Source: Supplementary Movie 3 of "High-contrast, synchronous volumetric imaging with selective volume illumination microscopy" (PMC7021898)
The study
The authors combine light-field detection, which captures a whole volume in one camera snapshot, with illumination restricted to the volume of interest, and try it on several living samples.

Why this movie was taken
It is part of the test on fluid flow in the squid-bacteria symbiosis. A hatchling Hawaiian bobtail squid (Euprymna scolopes), anaesthetised in 2% ethanol/seawater, has its mantle cut open to expose the light organ, and agarose is removed so the organ meets the surrounding seawater. GFP-expressing Vibrio fischeri were added about 2 h before imaging. Nearby squid tissue is autofluorescent. Bacteria were tracked by software with manual correction; white balls are probably the tracking markers. Coloured lines are tracks, coded by depth (0-100, presumably µm). The fine grid probably comes from the light-field method. Single panel, 20 volumes per second, about 5 s; imaged volume about 600 × 600 × 100 µm. The scale bar is probably 100 µm (taken from the related figure).

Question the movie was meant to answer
How do bacteria in the seawater around the light organ move in three dimensions?

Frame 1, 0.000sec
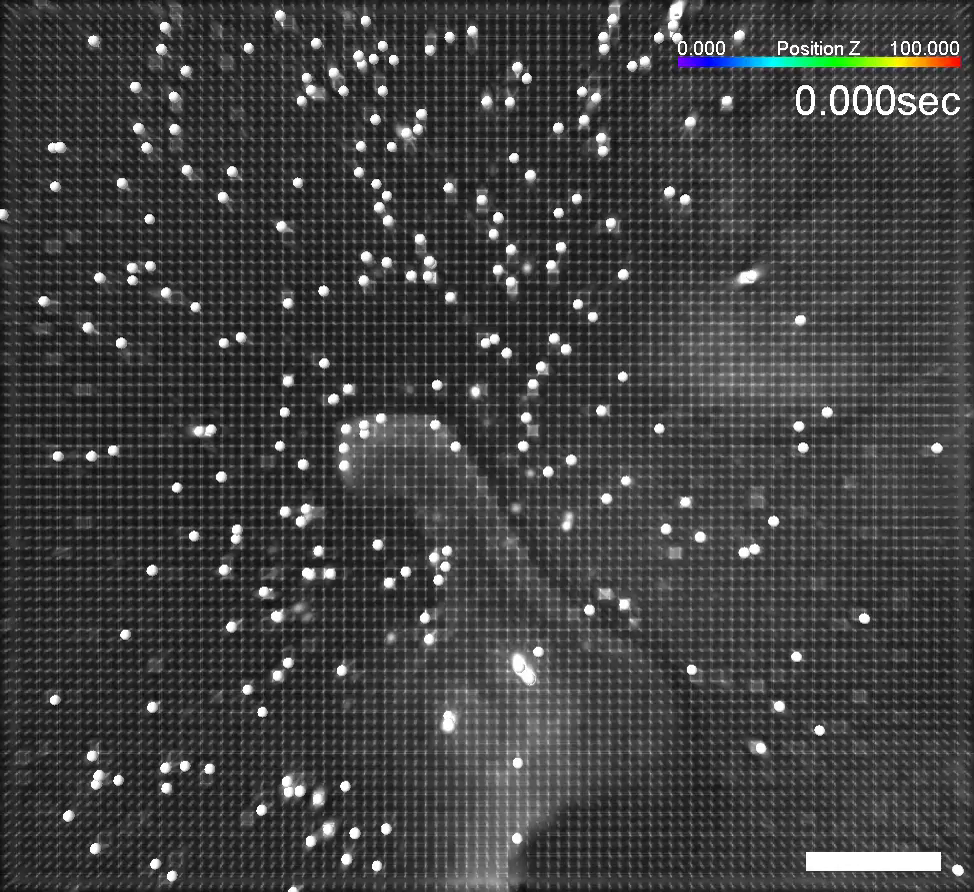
The hatchling squid's light organ recruits *Vibrio fischeri* from seawater. On each side, finger-like appendages covered in ciliated epithelium surround the pores that lead into the crypts where the symbionts settle. Earlier work on this organ showed that long, coordinated cilia draw water and bacterium-sized particles toward the appendages, while shorter cilia near the pores mix a sheltered zone where bacteria can gather in mucus. In life, mantle ventilation brings the water in. Here the animal is anaesthetised and cut open, so directed transport should come mainly from cilia still beating, with bacterial swimming as a second contributor. The movie tests how the two combine in three dimensions.

The curved, blunt-tipped tissue in the middle of the volume, visible by autofluorescence, is probably one such appendage, joined to the organ body at its base. GFP-labelled bacteria, marked by balls much larger than the cells, are scattered through the seawater mostly as separate points, denser beyond the tip and on the concave side than across the opposite flank. Several markers overlie the tip, but this projection cannot show whether those cells touch the epithelium. No tracks exist yet, so the frame gives only starting positions; flow direction and speed remain unknown.

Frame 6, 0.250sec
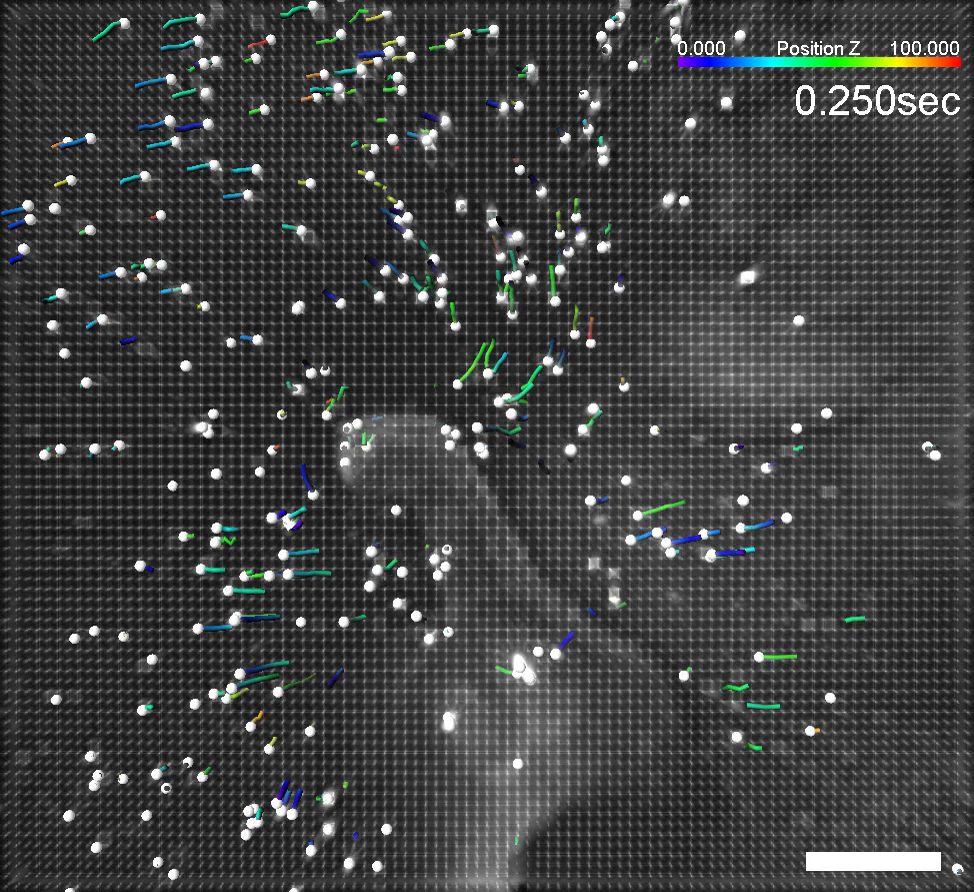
Cilia on the appendage are probably driving a directed current. Within a quarter second, bacteria from beyond the tip stream down toward it, and others on the convex flank move in toward the tissue. On the outer concave side the stream heads away from the appendage, while farther out past the tip bacteria travel the opposite way, back toward the inflow. These opposing streams suggest a recirculating eddy, though no single cell has yet completed the loop.

The fastest bacteria near the tip cover roughly 40 µm in 0.2 s, close to 200 µm/s. Neighbours also run in parallel, which favours water carrying them over independent swimming, although the cilia themselves are not visible. Depth differs too: tip inflow lies mostly mid-volume, while much of the distant opposing stream is at lower Z.

Markers over the tip and in the pocket nearest the concave face barely shift. Those cells may be sheltered or attached, but some could be autofluorescent tissue.

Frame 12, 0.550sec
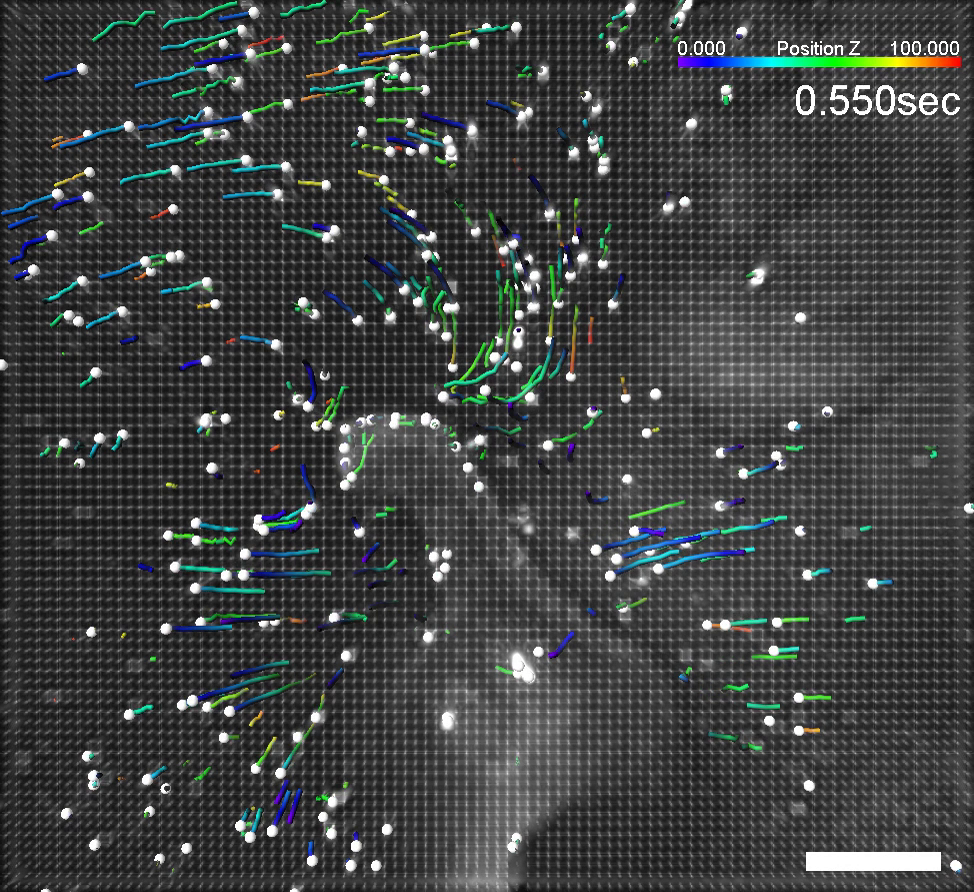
Water driven toward the appendage now visibly turns at its tip. Bacteria entering from beyond the tip descend in parallel and bend toward the free end of the appendage, at roughly 100-130 µm/s. Just past the tip, on the concave side, short tracks run down toward the pocket and then swing outward, and below them the outflow fans away from the tissue. This supports one continuous current passing around the tip, although it is pieced together from different cells. The return stream and the inflow to the convex flank keep their direction, as expected if cilia beat steadily.

The tip is not uniformly still, since one bacterium sweeps across it toward the concave side at about 60 µm/s. Markers also now line the tip's margin with only short tracks. They may be cells slowed near the ciliated epithelium, or software detections of its autofluorescent edge. A small cluster deep in the concave pocket stays put, while other markers there disappear, so shelter in the pocket remains possible but unproven.

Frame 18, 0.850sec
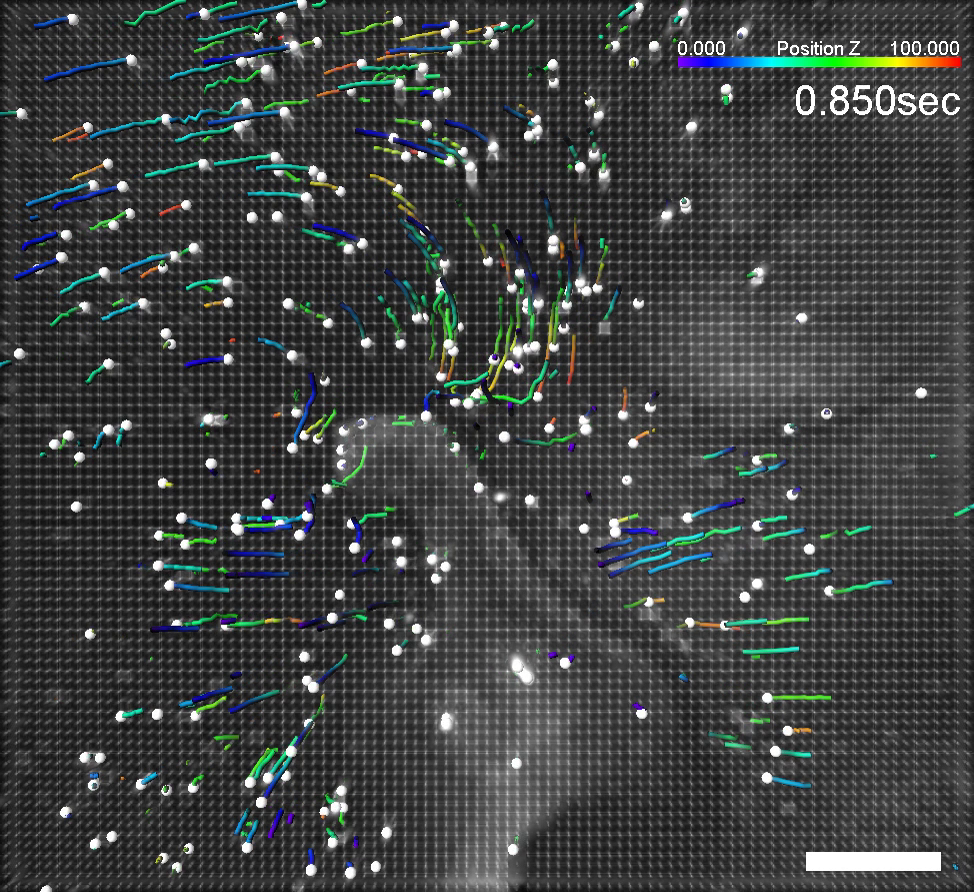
The appendage's current stays nearly steady over this interval, as expected if its cilia keep beating, and the water on the concave side looks increasingly like one eddy. Cells in the distant return stream still travel at about 65-95 µm/s, and curved tracks beyond the tip show others turning down toward the tissue. Between the opposing streams, out to the concave side, a few bacteria barely drift, marking a probable eddy centre.

Two cells now link the tip to the concave side. One, low in the volume, passes beside the tip at roughly 100 µm/s, while the cell already seen crossing the tip reaches its concave margin at about half that speed. Drag near tissue could explain the slower cell.

Cells on the convex flank keep approaching, but some leading tracks end near the tissue, so capture cannot be distinguished from lost detection. New untracked markers in the concave pocket likewise do not yet demonstrate gathering.

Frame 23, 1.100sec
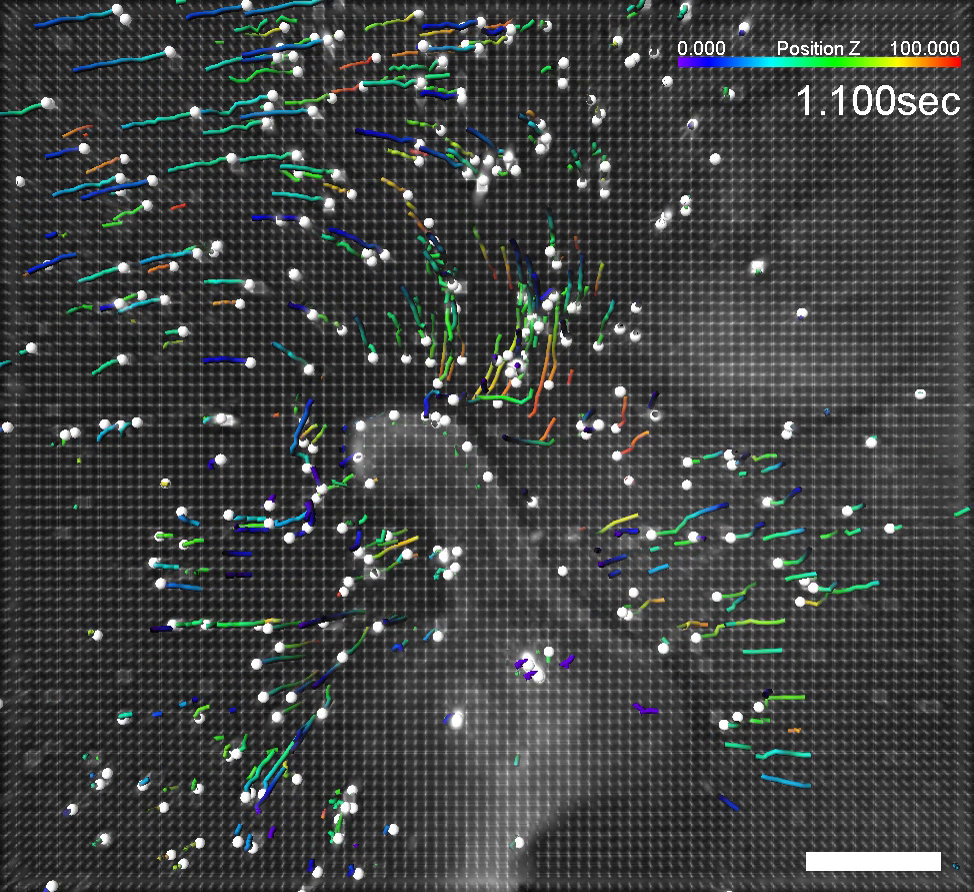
The light organ jerks, and the current falters with it. From about 0.85 s, inflow level with the shaft drops from about 100 to 30-55 µm/s and the concave outflow slows too. By 1.05 s the tip has swung about 10 µm toward the convex side and the organ body about 5 µm. Separate tissue across the water shifts in another direction, so this is not stage drift. The water slows slightly before the tissue swings, which suggests a weak body contraction pushing on both, perhaps of the mantle or a heart, rather than a pause in the cilia. Inflow then recovers to about 130 µm/s; the distant return stream barely changes.

The pocket proves partly flushed rather than uniformly sheltered. High in the volume, a bacterium leaves it outward at about 100-150 µm/s, while the bright spots on the concave face shift with the tissue, so they are attached cells or part of it. Farther down, new tracks leave obliquely and join the spreading outflow.

The bacterium that crossed the tip has nearly stalled just beyond its concave margin, and a high-lying one on the convex side slows to about 50 µm/s. The same disturbance could explain both, without mucus or capture. The short, crooked tracks over the organ body look like jitter around bright spots.

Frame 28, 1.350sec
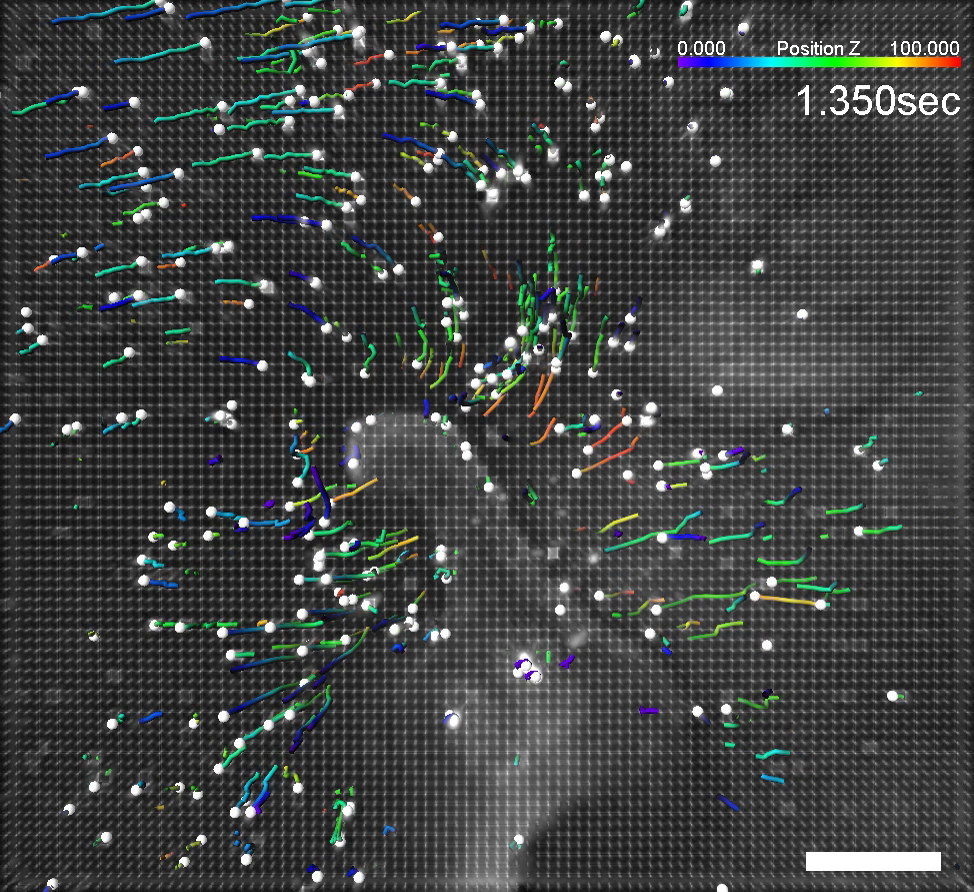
The current has recovered, and the organ is creeping back toward its resting position: the tip has already lost about a third of its 10 µm shift. Cilia probably supply most of the momentum again, because bacteria move fastest within roughly 150 µm of the appendage and slow as the flow spreads. On the concave side, cells in the oblique outflow travel at about 130 µm/s, those farther out at only 40-80 µm/s, and the outermost barely drift. The few tracked inside the pocket are slower than the outflow, at about 95 µm/s, so the fastest water is not seen right at the epithelium. The return stream weakens from about 100 µm/s at its outer edge to near zero level with the tip, a gradient that fits a turning eddy.

On the convex side, the high-lying bacterium that had approached slowly near the tip now heads for the flank at about 100-140 µm/s. Its earlier slowness fits the brief interruption better than its depth. Faint, unmarked spots also lie along this flank where tracks end. If they are bacteria, some endings reflect missed detection rather than capture.

The pocket holds more markers, but others still leave. The stalled cell cannot be followed confidently among them, so retention remains unproven.

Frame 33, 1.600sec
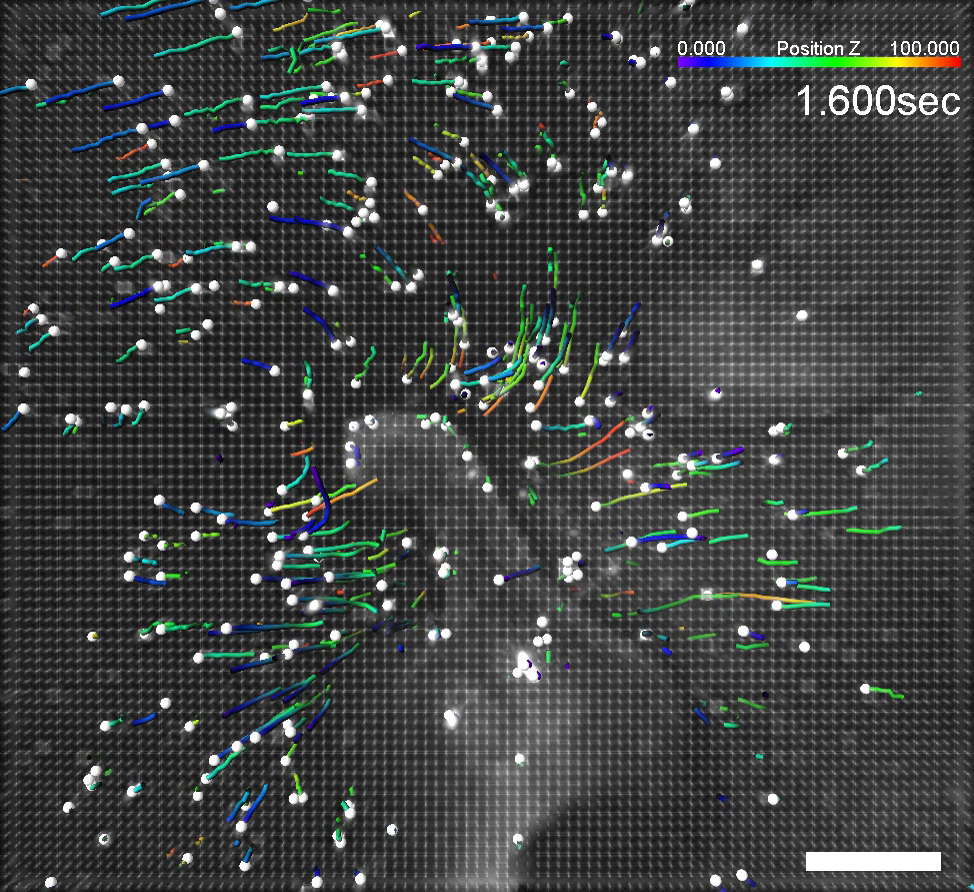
Water probably crosses the appendage's shaft as well as rounding its tip. A low-lying bacterium appears over mid-shaft and moves roughly 30 µm from the convex toward the concave side. It may be passing over or under the tissue, although one short track could also be a linking error between neighbouring detections.

The approach is also three-dimensional. Near the tip on the convex side, a high-lying bacterium moves in at about 130 µm/s, and its track shifts toward mid-depth as it nears the flank, so cilia may draw water along the depth axis too. On the concave side, a single low-lying track comes down past the tip and bends outward, joining two parts of the current previously pieced together from different cells.

Several markers now crowd the convex flank, where faint unmarked spots lay before. Incoming cells may be bunching there, but late or duplicate detections could produce the same group. Elsewhere the current keeps its pattern.

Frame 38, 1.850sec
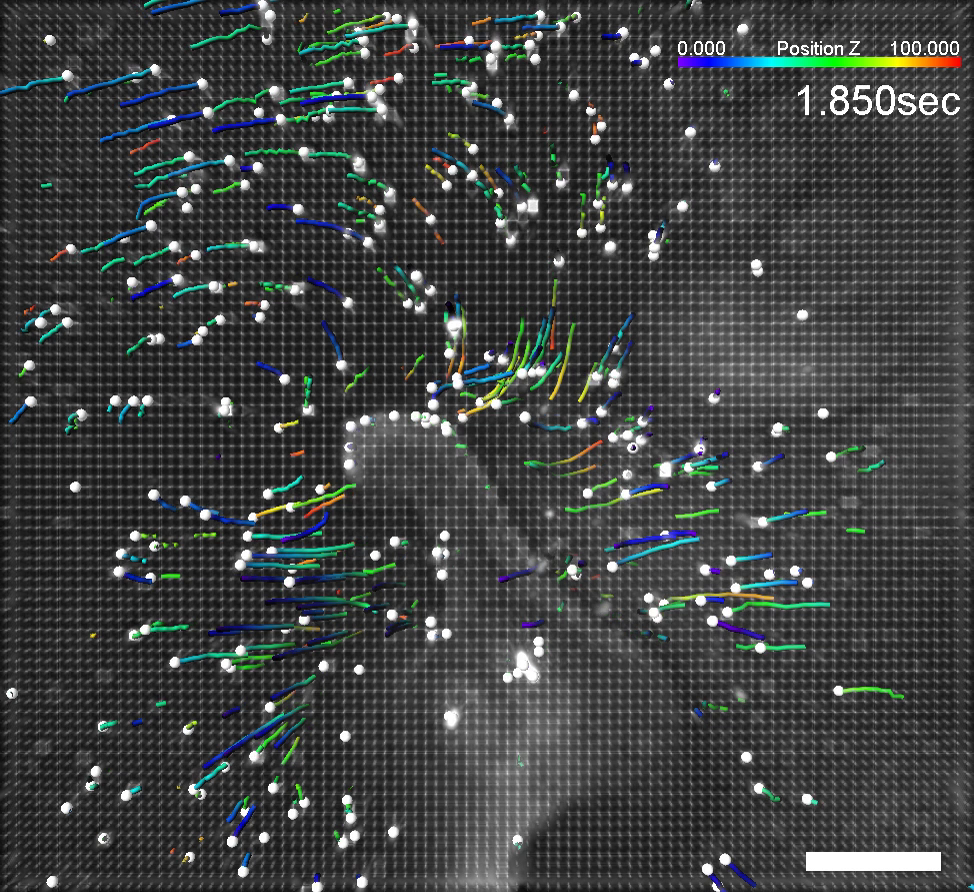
Water on the convex side probably accelerates as cilia draw it toward the appendage, most clearly near the level of the tip. There, bacteria far out approach at only about 40-80 µm/s, while some nearer the flank reach roughly 150 µm/s. Level with the shaft, cells far out are already fast, near 100 µm/s, so the gradient is weaker. The outflow showed the reverse, so the drive is probably on or near this tissue, although other ciliated surfaces outside the volume could add to it. The inflow also spans depth: a low-lying cell approaches at about 100 µm/s, in the same direction as mid-depth cells.

The apparent bunching on the flank did not last: its markers have dropped from about five to one or two, with faint unmarked spots nearby. Intermittent detection now looks more likely than accumulation, though some cells may have moved on.

The low-lying mid-shaft track has ended without reaching the concave side, and another short one has appeared nearer the base, so passage past the shaft remains tentative. Markers lining the tip still show no clear transport, while the return stream continues at about 100 µm/s.

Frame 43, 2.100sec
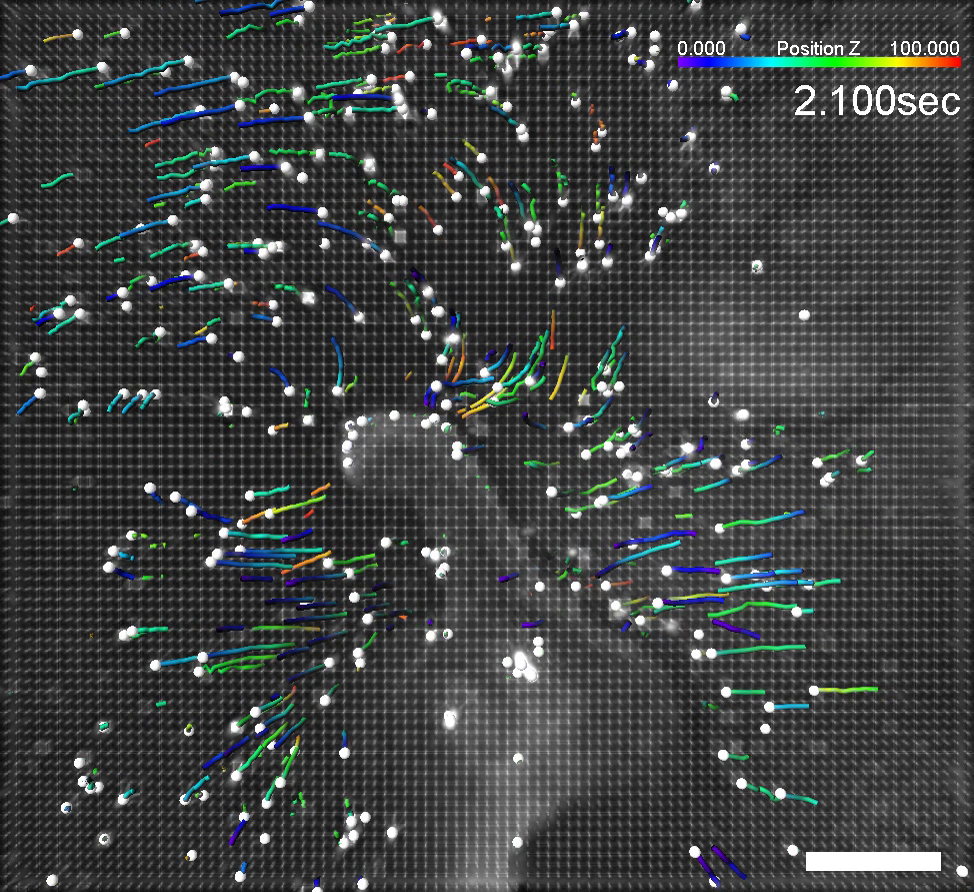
The water on the concave side now behaves more clearly as a closed eddy, probably because the appendage's cilia keep pushing its inner edge. Beyond the tip, two low-lying bacteria travel nested arcs. The one nearer the tip changes from moving toward the appendage to moving down and slightly outward, at about 80 µm/s, while the one closer to the eddy's centre covers roughly 50 µm/s. Slower motion nearer the centre is expected of rotating water. At the far outer side, a few cells drift slowly away from the base toward the return stream, at about 30-40 µm/s, supplying the missing outer side of the loop. No single cell has circled it. Such recirculation could carry missed bacteria back past the tissue.

Several markers along the tip's margin drop out together and reappear in nearly the same places within about 0.1 s, so many are probably detections of the autofluorescent edge rather than attached cells. Inflow to the convex flank continues unchanged.

